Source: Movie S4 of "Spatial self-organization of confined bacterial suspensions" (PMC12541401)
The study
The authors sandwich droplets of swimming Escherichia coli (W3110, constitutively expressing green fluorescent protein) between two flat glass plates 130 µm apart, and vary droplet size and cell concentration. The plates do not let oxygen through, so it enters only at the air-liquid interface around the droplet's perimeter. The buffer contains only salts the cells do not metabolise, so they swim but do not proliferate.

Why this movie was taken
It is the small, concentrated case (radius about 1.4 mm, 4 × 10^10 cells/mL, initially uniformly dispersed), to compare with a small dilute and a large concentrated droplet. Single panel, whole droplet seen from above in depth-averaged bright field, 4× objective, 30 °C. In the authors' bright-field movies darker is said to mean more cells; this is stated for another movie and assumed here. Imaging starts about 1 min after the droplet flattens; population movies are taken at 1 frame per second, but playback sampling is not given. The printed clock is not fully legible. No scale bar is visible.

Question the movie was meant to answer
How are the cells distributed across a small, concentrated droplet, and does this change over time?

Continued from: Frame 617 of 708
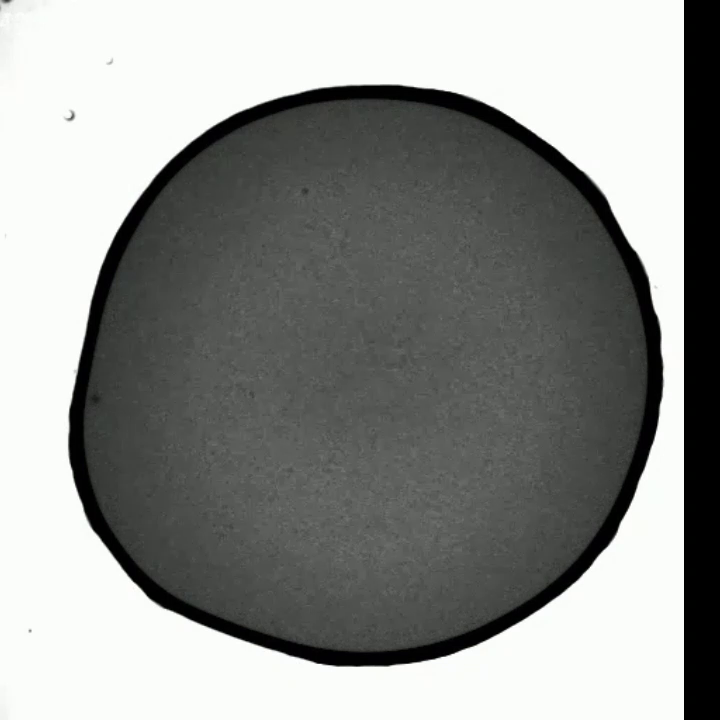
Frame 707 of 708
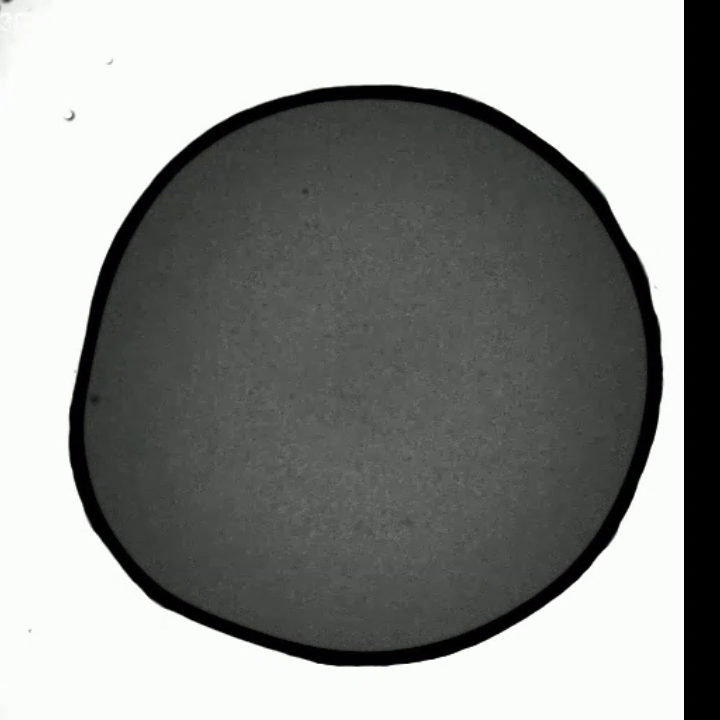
The population stays free of a core, but it is not quite even: cells keep gathering slowly toward the air. The last faint darkening at the middle clears while the outer quarter-millimetre, all the way round, darkens slightly further and ends about a quarter dimmer than the centre. The centre brightens as the margin dims, and it ends as bright as in the first frame, so a lighting drift does not explain this. A slow outward shift suggests that many cells still swim and favour the oxygen-rich interface; the same strain gathers there in the authors' aerotaxis recording (Movie S6).

No new core or ring forms for about 11 minutes, longer than the 7 minutes in which the core first sharpened, so this is not just a brief pause before another cycle. It supports the idea that each cell now consumes less oxygen. If oxygen really does reach the centre, a simple diffusion balance using the initial shell depth of about 0.25 mm suggests a drop of roughly an order of magnitude, though the early shell was not at steady state. That condition is not settled, because the dye in Movie S5 still shows a gradient falling toward the centre. For this small, crowded droplet, the segregated state was therefore transient within the movie, ending in a broad, nearly flat interior with a denser margin.

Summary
Respiring E. coli shape their own oxygen supply, and that supply probably decides where they can swim. Oxygen enters at the perimeter and is probably exhausted farther in, where swimmers stall. The evenly loaded population is already banded in frame 1 and has a paler shell around a darker core by frame 57. The shell then widens from about 0.25 mm to 0.64 mm (frame 193), 0.8 mm (315) and 1.1 mm (465), while the core shrinks and darkens, falling to about 5% of the droplet's area. The border's pace is uneven: about 16 µm per minute at first, 8 around frames 180–240, about 14 from frame 290, and over 20 at the end. Cells are packed into the core, while others move toward the air. From about frame 287, the darkening shell shows that release outward dominates. The core vanishes by about frame 580. The interior ends nearly even, with a denser outer margin. Retreating consumers, focusing of oxygen onto a shorter core edge, and falling respiration per cell could together drive this. The clock's visible digits advance by 7.7 per frame; read as seconds, the movie lasts about 90 minutes, as does the authors' simulation of this case (Movie S9).

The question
The movie answers the question clearly for the pattern and its change, and only partly for cell numbers and cause. The cells do not stay evenly spread: they segregate into a sparse shell and a dense, contracting core, then remix. Frame 1 shows early banding, frame 57 the clear shell and core, frames 193–465 contraction and darkening, and frames 565–585 the loss of the core. By frame 707 the outer quarter-millimetre is about a quarter dimmer than the centre, although both were equally pale in frame 1. Within the core, the densest material forms a ring around a paler centre until late. Darkness is assumed to report cell number, and near-black tones hide core density. This movie shows neither oxygen nor swimming. Companion movies support the reading: oxygen dye in this same droplet places its low-oxygen edge at the core's border (Movie S5), cells swim outside the border and are nearly still inside in a comparable droplet (Movie S3), and a dilute droplet forms no core (Movie S1).

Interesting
First, the remixed population does not rebuild a core by the end, although it segregated readily at first. The observation is firm; reduced oxygen consumption per cell is a moderately confident explanation, supported by deeper oxygen penetration in Movie S5, but weaker swimming is an alternative. Respirometry on aged cells, a calibrated oxygen dye, or a metabolisable nutrient added to aged cells before droplet loading could test it.

Second, the densest band lies inside the core's border and moves inward around a paler centre (frames 1–465). I am confident of the pattern but not its cause: cells may swim on after oxygen runs out, or dense suspension may sink and spread. The authors' simulated core (Movie S9) has no such ring and does not become denser, so it may lack the process responsible. Density-matched buffer, passive tracers, non-flagellated mutants and depth-resolved imaging could separate these.

Third, a soft fringe surrounds the late core, and a halo briefly outlasts it, suggesting that arrested cells regain swimming and escape. Confidence is moderate, since arriving cells could contribute to the fringe. Photoconverting core cells and tracking them as oxygen returns would test this and measure recovery time.

